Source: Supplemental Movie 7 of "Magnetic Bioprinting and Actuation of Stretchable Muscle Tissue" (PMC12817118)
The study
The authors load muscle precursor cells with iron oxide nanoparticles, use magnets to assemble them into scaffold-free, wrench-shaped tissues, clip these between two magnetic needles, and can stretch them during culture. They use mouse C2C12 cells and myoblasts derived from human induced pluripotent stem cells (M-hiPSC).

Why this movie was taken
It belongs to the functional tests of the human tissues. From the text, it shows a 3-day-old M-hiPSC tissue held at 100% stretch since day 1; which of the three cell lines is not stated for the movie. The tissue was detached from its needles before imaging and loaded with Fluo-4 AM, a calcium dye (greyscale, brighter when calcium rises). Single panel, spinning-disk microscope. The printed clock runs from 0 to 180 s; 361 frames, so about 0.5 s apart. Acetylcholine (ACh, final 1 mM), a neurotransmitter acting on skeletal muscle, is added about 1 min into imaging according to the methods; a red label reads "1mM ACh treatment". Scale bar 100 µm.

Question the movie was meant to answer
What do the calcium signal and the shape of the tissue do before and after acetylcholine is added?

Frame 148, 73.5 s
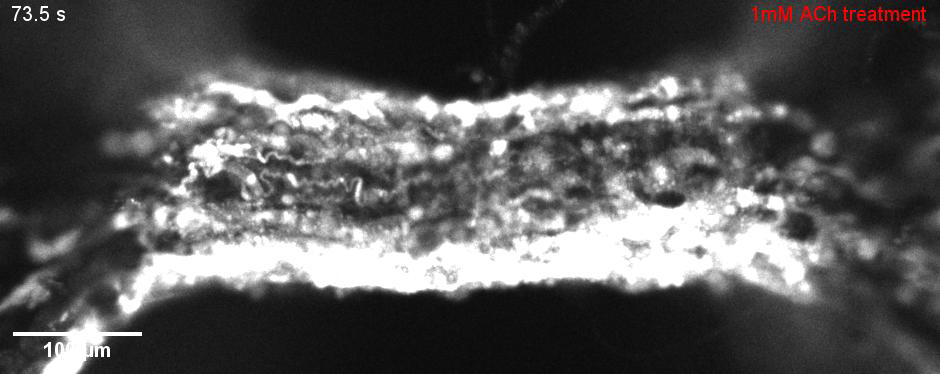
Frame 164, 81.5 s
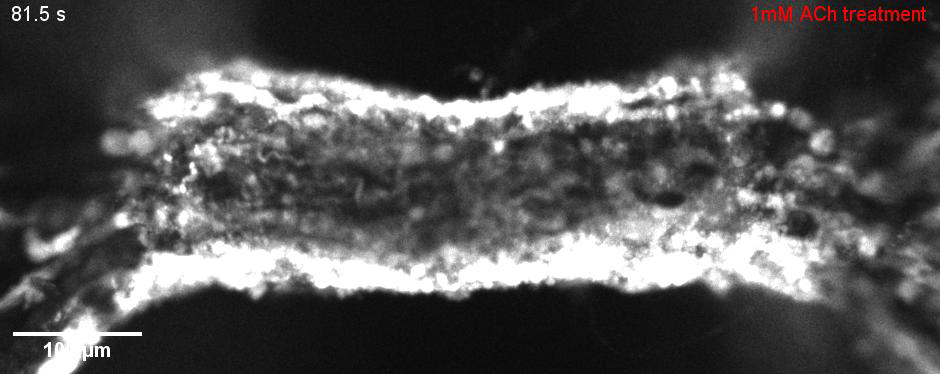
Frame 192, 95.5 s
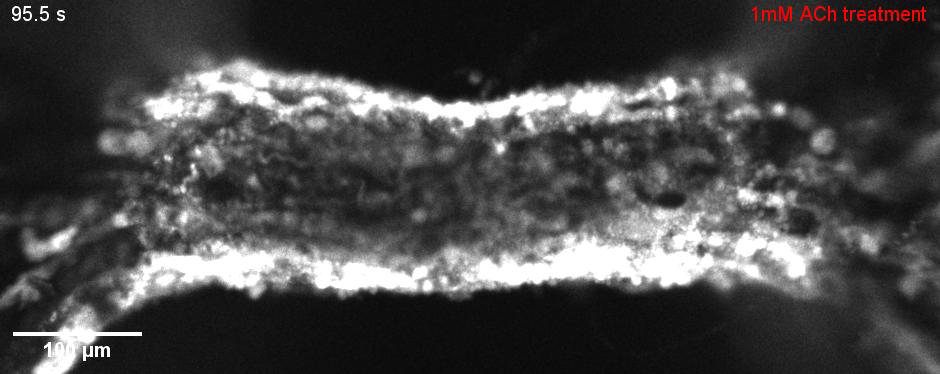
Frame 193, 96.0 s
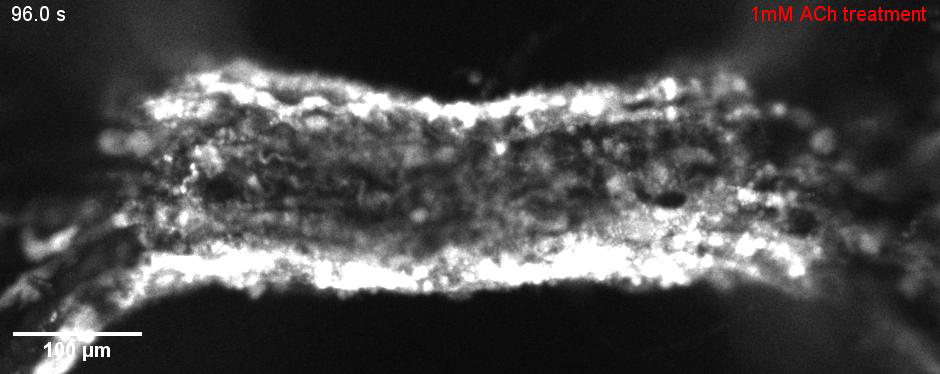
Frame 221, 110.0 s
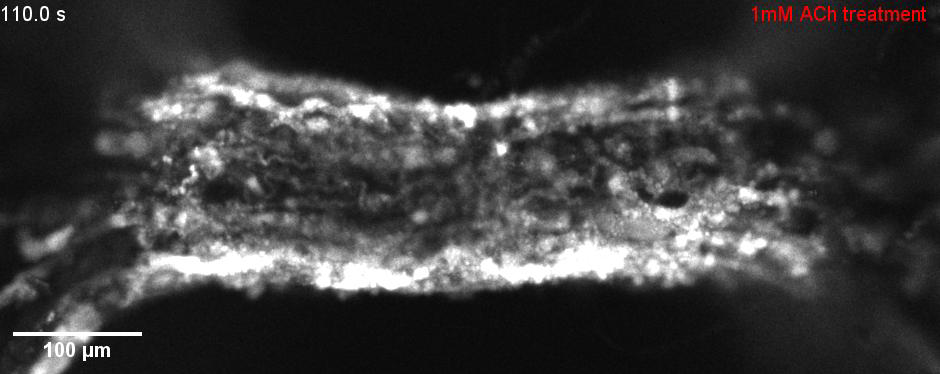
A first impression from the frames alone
Re-lengthening starts late and runs at a nearly constant, very slow rate, unlike simple elastic recoil. Seen: the strip shortens about 15% within roughly 10 s, holds from 73.5 to about 96 s, then lengthens by about 0.5, 0.5, 0.7, 0.6 and 0.5% over successive intervals of 14-21 s (my earlier measurements). That is about 0.02-0.04% per second, roughly a hundred times slower than the peak shortening, with no fast initial phase. Known: passive viscoelastic recoil after force loss usually starts fast and decelerates. Inference: force may fade very slowly, as in a contracture or a latch-like state, while fluorescence falls; or most of the deformation is plastic, because the strip was detached from its stretch and nothing pulls it back.

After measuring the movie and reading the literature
Muscle strip's steady re-lengthening averages two unlike halves
In one filmed strip of lab-grown human muscle, acetylcholine caused about 16% shortening and only about a fifth of that was regained over 100 seconds; the seemingly steady, late recovery is the average of a left half that lengthened early and slowed down and a right half that first went on shortening, for reasons not tested.

What would decide the cause, a contraction blocker or force record during the hold and z-stacks for tilt, is not in these data. What follows is motion seen in one strip.

The strip contracts hard when acetylcholine arrives. Patch tracking gives 16.7% shortening by 73 s, fastest at about 4.5% per second and settling with a time constant of about 2.6 s. It gives back only about 3 points by 180 s; matching to pre-ACh frames agrees, with length ratio 0.844 at 80 s and 0.872 at 171 s. The reader's central measurement stands: recovery is small, roughly a hundred times slower than contraction, and nearly linear for the strip as a whole. Degraded copies of one frame give no strain and an injected 3% stretch reads 3%.

Two corrections follow. The tracked mean is shortest near 80 s and rising by about 86 s, earlier than stated, although spatial resampling leaves the onset uncertain up to about 122 s. More important, the average hides two behaviours. The left half lengthens 1.6% by 96 s and over 5% by 165 s, decelerating as ordinary recoil does. The right half shortens a further 0.7% before it lengthens. Row bootstraps keep the halves apart, and 11 of 12 overlapping sub-windows fit the pattern at 101 s; one upper-middle window does not. The apparent hold is largely these motions cancelling, so the missing fast phase, the premise for a latch-like state, fails on the left and the inference loses support.

The best reading is ordinary, incomplete and uneven relaxation as drive fades in a tissue cut free of its anchors. Strain follows falling fluorescence overall, but fluorescence mixes calcium with bleaching, saturation and focus, and the two halves' signals do not fall in the order in which they lengthen. The strip was also creeping shorter by 0.022% per second before the drug. Tilt or rolling may shape the regional pattern, since parts leave focus and the strip bows.

Movie 6, the one testable comparison, does not repeat the whole-tissue recovery. Day-0 tissue in Movie 5 does not contract.

The paper plots one contraction value per tissue and before/after images of what appears to be this strip, Figure 8G,H; the text read gives no relaxation time course, and Figures S19 and S33 could not be opened. Linear-looking early relaxation with uneven local lengthening is known in myofibrils, and broad recovery timescales in microtissues. Only the setting is new.

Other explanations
1. Mostly plastic or unopposed shortening (about 0.2 as main reason for small recovery; compatible with the best reading). For: detached from needles, about four fifths of the shortening persists, Movie 6 barely recovers, fine strands look wavy (some already faintly bent before ACh). Untested: cannot be separated from residual force without a blocker.
2. Out-of-plane tilt, rolling or z-drift makes the regional pattern (about 0.2). For: top edge and right end leave focus, transverse displacement is an arch (uy +7 px mid-left, -1 px at x 520), upper and lower rows disagree at x 300-460, and a debris thread in the medium comes into focus. Against: blur alone gives no strain; 5% from a flat start needs about 18 degrees, roughly 60 µm of height over the left half (geometry), yet its landmarks remain recognisable. A smaller change from an already tilted state is not excluded.
3. A special latch-like state or contracture holding force (about 0.05). For: whole-strip average looks held and then linear. Against: the hold is largely opposite regional motion cancelling. Not excluded for the right half, which does stay short longer; no force or blocker data.
4. Pure tracking or brightness artefact (below 0.03): rejected by null and injection tests.

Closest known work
Nearest: PMC7932984 (opened, passages): myofibril and intact-fibre relaxation starts with a slow, seemingly linear isometric phase, then 'give' of weaker sarcomeres and inter-sarcomere dynamics. Same in kind: linear-looking early relaxation, local lengthening at unequal times. Different: isometric force, single myofibrils, calcium removed abruptly, much faster. Left as new: only the setting, one unloaded multicellular iPSC strip over 100 s, measured as strain. PMC7500532 (opened, passages): microtissue stress relaxation and recovery have broad timescales (augmented stretched exponential); anchored in collagen, passively stepped. PMC4337710 (opened, passages): human myobundle ACh force and calcium traces; relaxation after ACh not discussed in the passages seen. PMC7181829 (opened, passages) and PMC5760720 (opened, passages): ACh calcium transients in anchored human tissues; no free-length recovery in passages seen. PMC7351515 (abstract only): modelling of regions lengthening while others shorten. PMC5037370 (abstract only): viscoplastic matrix in smooth-muscle microtissue.

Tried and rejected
Repeated frames: none in the main movie. Brightness, noise and blur as source of false strain: 0.01% or less. Cumulative-tracking drift: sequential, fixed-template and direct frame-pair measurements agree on sign and on about 2.6-3%, though transverse strain differs (-4.2% against -3.1%). Simple linear recovery: worse than delayed or saturating models. Earlier fluorescence fall on the left as cause of early left lengthening: not supported. First landmark-fit run returned no output and was redone. Not possible here: blebbistatin, force, washout, z-stacks.

